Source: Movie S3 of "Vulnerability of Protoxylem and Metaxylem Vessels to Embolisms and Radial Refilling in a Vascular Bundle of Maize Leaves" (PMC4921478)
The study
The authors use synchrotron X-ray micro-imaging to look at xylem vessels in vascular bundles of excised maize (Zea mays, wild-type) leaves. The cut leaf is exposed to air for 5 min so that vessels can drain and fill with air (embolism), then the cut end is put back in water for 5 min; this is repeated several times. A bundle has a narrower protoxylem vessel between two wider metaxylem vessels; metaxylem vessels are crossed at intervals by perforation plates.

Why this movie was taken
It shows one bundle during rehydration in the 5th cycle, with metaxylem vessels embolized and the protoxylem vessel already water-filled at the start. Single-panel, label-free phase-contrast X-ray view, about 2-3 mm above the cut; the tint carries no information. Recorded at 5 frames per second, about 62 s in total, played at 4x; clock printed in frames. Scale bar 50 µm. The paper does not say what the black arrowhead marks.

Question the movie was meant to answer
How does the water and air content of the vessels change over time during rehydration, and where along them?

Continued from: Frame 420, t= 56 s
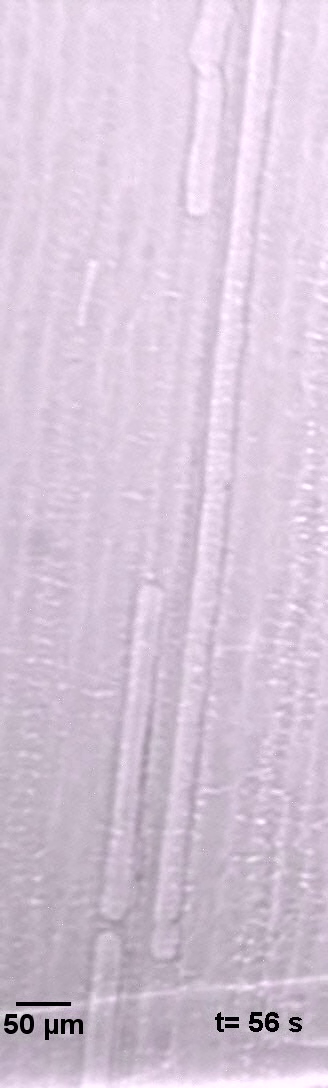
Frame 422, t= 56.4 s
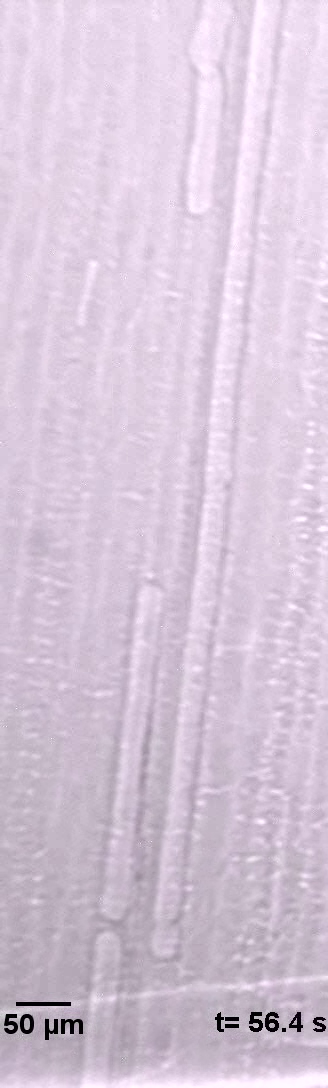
Neither metaxylem vessel refills measurably in these 0.4 s. In the first, the gas end farther from the cut draws back by no more than 1-2 µm, against the 2-3 µm its recent pace would give. The meniscus may be pausing at another wall feature, as it did near 42-45 s, but the shortfall is too close to the detection limit to call a new pinning event. The plug stays about 335 µm long, and its nearer meniscus does not move.

In the second metaxylem, the rising water also gains at most 1-2 µm, remaining roughly 30 µm short of the plate. This too is close to what its steady pace would predict, so it does not show that supply from the cut has stopped. The gas end keeps its rounded shape, and beyond the plate this vessel remains embolized.

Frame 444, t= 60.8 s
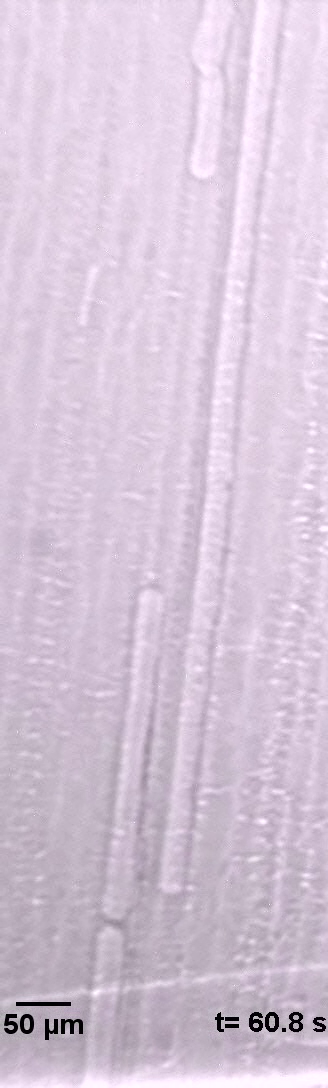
Water in the second metaxylem has now crossed the perforation plate, so the plate delays the rising front but does not stop it. The gas end retreats about 58 µm in total. It slips toward the plate at about 20 µm/s between 57 and 57.8 s, then holds about 10 µm short of it for roughly a second, with one corner of gas trailing along the wall. It rounds off at the rim near 59.4-60 s and is some 17 µm further on at the next view, at 60.2 s. The first vessel's gas ends and the tissue shift slightly at that same moment, so a little recording may be missing and the speed of the crossing is uncertain. The pause itself fits a contact line pinned where the opening narrows; in other xylem and model channels, menisci likewise stop at perforation plates and then accelerate (PMC6331423). No gas is evident behind the front, which strengthens the case for axial filling from the cut, although side entry could contribute.

In the first metaxylem, the isolated plug lengthens to about 370-375 µm. Its far gas end retreats about 32 µm, so the hesitation at 56.4 s was not lasting pinning; the nearer meniscus yields about 3 µm. Gas on the cut side of the lower plate advances another 5 µm, leaving only a thin dark partition, probably the plate with a little water.

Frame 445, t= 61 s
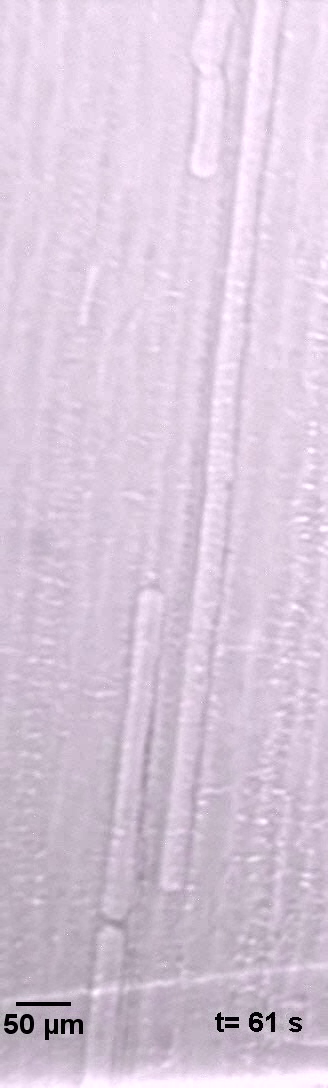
Water in the second metaxylem gains only 1-2 µm beyond the perforation plate in these 0.2 s, as expected for the 8-10 µm/s at which the front has moved since its crossing step at 60.2 s. The front is therefore advancing evenly in the wider lumen and is neither racing on after its release from the plate rim nor visibly pinned again. The gas end neither rebounds toward the plate nor breaks up, so the crossing holds: water still occupies the lumen on both sides of the plate.

The first metaxylem does not visibly change beyond perhaps a micrometre at the plug's far end. Its isolated plug still lies between two intact menisci, and the thin partition at its lower plate persists. Refilling is still incomplete, with gas remaining in both vessels, and the interval adds nothing to the choice between gas compression, dissolution and escape.

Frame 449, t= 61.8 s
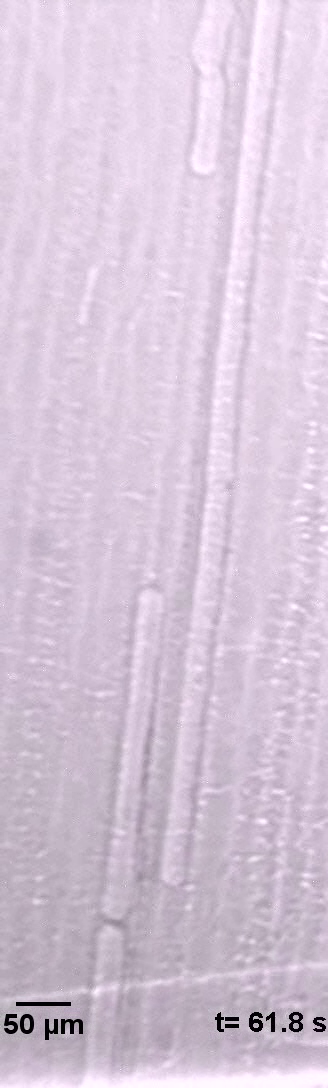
Water in the second metaxylem continues beyond the perforation plate without a pause. Its gas end withdraws about 5 µm in 0.8 s, roughly 7 µm/s and close to its pace since 60.2 s. It also changes from blunt to rounded as its corners pull away from the wall. A blunt gas end implies a nearly flat meniscus with little capillary pull, so the rounding suggests water is wetting the wall better here, and part of the movement may be reshaping and not new inflow.

In the first metaxylem, the far gas end draws back perhaps 2-3 µm, in line with its recent creep, while the nearer meniscus stays pinned and the lower plate's partition persists.

By 61.8 s both vessels are still only partly refilled: one mainly from a mid-vessel plug probably fed sideways, the other probably from the cut. The movie leaves the water's entry points and the fate of the displaced gas unresolved.

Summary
Maize xylem vessels are dead tubes that conduct only when water-filled. Here, two embolized metaxylem vessels partly refill beside a protoxylem stated to be filled.

Gas pockets, probably in the protoxylem, clear first, each from its cut-side end: beside the lower plate by 2 s, beside the upper by about 10 s. In the first metaxylem, water collects on the cut side of the lower perforation plate by 7 s while a band midway between the plates darkens. At 12 s a water plug bridges the lumen there, probably fed through the side wall. It grows from about 55 µm (13.2 s) to about 375 µm (60.8 s), almost entirely away from the cut. Meanwhile the gas below the plate reverses and advances, squeezing its water pocket to a thin partition.

The second vessel's water front comes into view at about 41 s, probably rising from the cut. It approaches its plate, hesitates there near 58-60 s and crosses by 60.2 s. At 61.8 s gas remains in both vessels. It may have been compressed, dissolved or displaced through plates; the movie cannot separate these.

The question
The movie answers this partly. It clearly shows that refilling is uneven in time and place: gas pockets, probably protoxylem, first (0-10 s), then one metaxylem from an isolated mid-segment plug (12-13.2 s onward; compare 13.2, 30, 52.6 and 61.8 s), then the other by a front from the cut side (41-61.8 s). The plug's far meniscus varies between about 2 and 17 µm/s, and the second vessel's front pauses at the perforation plate before crossing. Some late steps are shared by both vessels and the tissue, probably skipped recording, so speeds after 41 s are approximate. The movie does not show where water enters: side-wall supply is inferred from the plug's isolation, axial supply from the lack of gas behind the front. In a companion recording of another bundle (Movie S1), water also appears part-way along a protoxylem, level with a metaxylem front stalled at a plate, which supports side entry between vessels. This movie ends before refilling is complete, and covers one bundle in one cycle.

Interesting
1. The plug's far gas end retreats about 300 µm, its near end only about 30 µm. The near gas lies between two water barriers, so trapped-gas compression, and not only wall pinning, may hold it. Its shortening of roughly 10% is within what capillarity could supply. Moderate confidence in the idea; test by puncturing that segment or changing ambient pressure.

2. Gas columns on both sides of the lower plate come within a few micrometres without visibly merging. A water film in the plate may confine bubbles. The approach is clear, the film is a guess; test with faster, higher-resolution imaging while pressurizing one side.

3. A thin line crossing the tissue near the cut-side edge advances away from the cut at about 2 µm/s after 30 s. The second vessel's meniscus overtakes it between about 46 and 51 s, so they move independently. It may be a water film climbing the leaf surface, offering another supply. Low confidence; test with a greased surface, or a contrast tracer applied only outside.

